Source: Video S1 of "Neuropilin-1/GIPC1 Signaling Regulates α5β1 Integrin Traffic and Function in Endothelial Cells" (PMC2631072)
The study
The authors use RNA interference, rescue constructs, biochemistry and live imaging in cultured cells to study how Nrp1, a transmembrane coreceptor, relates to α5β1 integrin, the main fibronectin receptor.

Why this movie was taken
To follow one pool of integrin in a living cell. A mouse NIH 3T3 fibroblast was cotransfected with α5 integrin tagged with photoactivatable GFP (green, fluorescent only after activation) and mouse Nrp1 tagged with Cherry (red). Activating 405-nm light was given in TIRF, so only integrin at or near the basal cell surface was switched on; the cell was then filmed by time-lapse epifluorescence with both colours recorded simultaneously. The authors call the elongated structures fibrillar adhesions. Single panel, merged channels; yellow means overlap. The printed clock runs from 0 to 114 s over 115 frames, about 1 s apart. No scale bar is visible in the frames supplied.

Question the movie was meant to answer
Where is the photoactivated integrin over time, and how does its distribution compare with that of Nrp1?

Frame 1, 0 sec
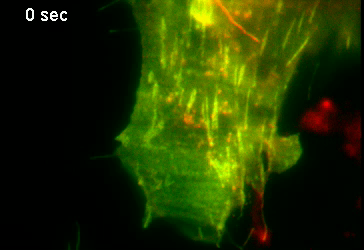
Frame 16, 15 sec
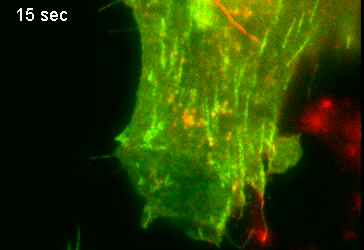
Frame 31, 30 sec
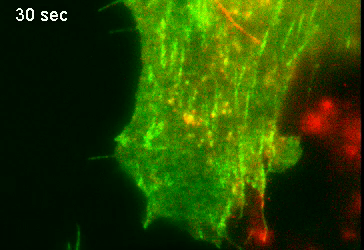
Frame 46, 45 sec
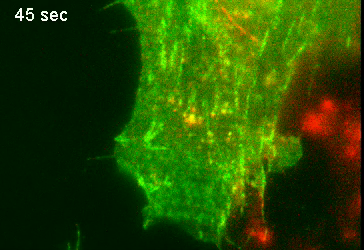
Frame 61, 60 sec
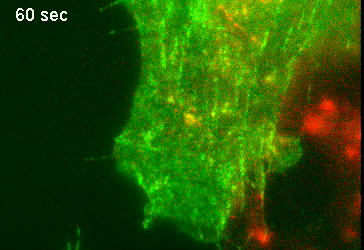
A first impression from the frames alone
Adhesions nearest the Nrp1 compartments lose marked α5 first and leave dual-positive beads at their tip. Seen: the bundle beside the Nrp1 puncta is among the brightest α5 at 0-6 s, thins by about 13-19 s, and by 26-30 s is mostly a faint line with α5/Nrp1 beads at its lower tip. The short streak above the cluster fades similarly, while upper-left streaks and left-flank arms stay continuous. This is earlier than the 45 s onset of central-streak loss given in the summary. Inference: α5 turnover may be fastest where Nrp1 compartments are docked, so distance to such a compartment could predict adhesion lifetime. Alternatives: uneven bleaching, uneven activation, or these streaks being less mature.

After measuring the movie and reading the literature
Central adhesions fade first; vesicle link unproven
In this one cell, bright central adhesions next to a cluster of vesicles lose their marked integrin sooner than adhesions at the upper left, but measuring them all shows no link to the nearest vesicle, and the vesicle cluster cannot be told apart from the brightness and central position of those adhesions.

The tests that would settle this cannot be run here. There is one cell, no illumination or bleaching control and no Nrp1 perturbation; Video S2 is the same recording, and S3 and S4 do not mark adhesions this way. What follows is a description of one cell, with the cause untested.

What the reader saw is partly real. Of six segments in the bundle beside the Nrp1 cluster, five fall below the cell-wide median by 26-30 s, against one of nine at the upper left. The short streak above the cluster also fades. Drift and defocus do not explain it, and because each frame appears rescaled for display, only comparisons within a frame are used.

Distance to the nearest Nrp1 punctum does not predict loss in any subset (rho 0.13 over 66 segments). Six of six segments in a lower-middle patch, far from the cluster, fade as well. Distance to the main cluster gives a weak relation (0.31) that largely goes when starting brightness is held fixed (0.17), and whose spatial bootstrap interval reaches zero. Starting brightness gives -0.53 and survives that bootstrap.

Some results go against a pure brightness account. Among the 25 brightest segments, brightness stops predicting loss, whereas distance to the cluster does (0.50). In that same group, distance from the cell edge does as well or better (-0.59), and with edge and brightness fixed the cluster effect falls to 0.15, matched by 28% of random anchor points. Cluster, central position and brightness overlap too much here to separate. The test is also weak: a planted halving near puncta was found in only 37% of trials. A modest compartment effect is therefore possible, but not shown.

The beads are not remnants of a retreating adhesion. The tip punctum is bright in Nrp1 at time zero and its green does not grow, though three of seven measured puncta do gain green. The authors marked this in Figure 7: solid arrowhead on the tip bead, open ones on puncta that fill. They also report that loss starts at once, with half of adhesions empty by 45 s and the rest by 115 s, so early fading does not contradict them.

Figures 8, 9, 11 and S5 do not time adhesion loss against vesicle distance. Related papers tie endocytic machinery to adhesion disassembly without a distance rule. What is left is a small description, that early-fading adhesions in this cell are central and bright, already visible in Figure S4. Many cells, raw intensities, an illumination map and Nrp1 lacking its SEA motif would decide it.

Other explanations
1. Proximity to Nrp1 compartments speeds loss (first reader): about 15%. For: among 25 bright segments cluster distance rho 0.50 (bootstrap 0.05 to 0.74), and only 4% of random in-cell anchors do as well; bright near vs far 0.57 vs 0.87, p = 0.18. Against: nearest-punctum distance fails in every subset (0.13 in all; 0.10, 0.06, 0.15 in bright subsets; 0.01 without bundle); the bright-subset cluster effect falls to 0.15 after brightness and edge are fixed, matched by 28% of random anchors, and to 0.32, p = 0.17 without the bundle. Power is poor: a planted halving near puncta was found in 37% of trials, near the cluster in 20%.
2. Uneven activation or bleaching as the whole cause: about 20%. For: horizontal fringes at 0 s; haze rho -0.42 and starting brightness predict loss. Against: uniform bleaching cancels within a frame. No illumination map.
3. Adhesion maturity class as the sole cause: about 10%. For: central segments fade more (edge rho -0.24 in all, -0.59 in 25 bright). Against: only -0.19 over all segments once brightness is fixed; no maturity marker.
4. Drift or defocus: unlikely.

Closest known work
Nearest: PMC2631072 (source, opened): same cell, bundle and tip bead; two-speed loss into Nrp1 vesicles; no test of distance. Left as new: only that the early-fading adhesions here are the central, bright ones, a one-cell description already visible in Figure S4.
PMC10641178 (opened, passages): Rab5, HPIP and RUFY3 localise to focal adhesions and their depletion slows disassembly; same machinery, no distance and no Nrp1.
PMC5603536 (opened, passages): tagged β1 integrin shows targeted vesicle delivery to focal adhesions; no local lifetime rule.
PMC4582102 (opened, passages): NRP1 and focal adhesion remodelling in β3-reduced endothelium; cites Seerapu 2013 on the Nrp1 cytoplasmic domain and adhesion turnover (PMC3856898, tried, not available).
PMC9534557 (opened): Expression of Concern on one blot in Fig 10F, not this imaging.
PMC11126613 (abstract only): NRP1/NRP2 co-traffic α5.
No paper found in these searches tests vesicle distance against adhesion lifetime.

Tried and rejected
Whole-streak segmentation without masking puncta (31 streaks): no relation with nearest punctum (-0.11, p = 0.55) and none significant with starting contrast (-0.27, p = 0.14); superseded because beads counted as retained signal. 66 masked segments, with S2 as a copy check (67 segments, similar values). Simple claim that brightness beats cluster distance: withdrawn after the bootstrap and bright-only subsets. Debris as bleach reference: dropped, since it rises then falls with display scaling. Planted-effect tests: limited power. Red signal in streaks not used as an Nrp1 level because green bleed-through cannot be ruled out. Segments are neighbouring pieces of streaks, so simple p values are optimistic.

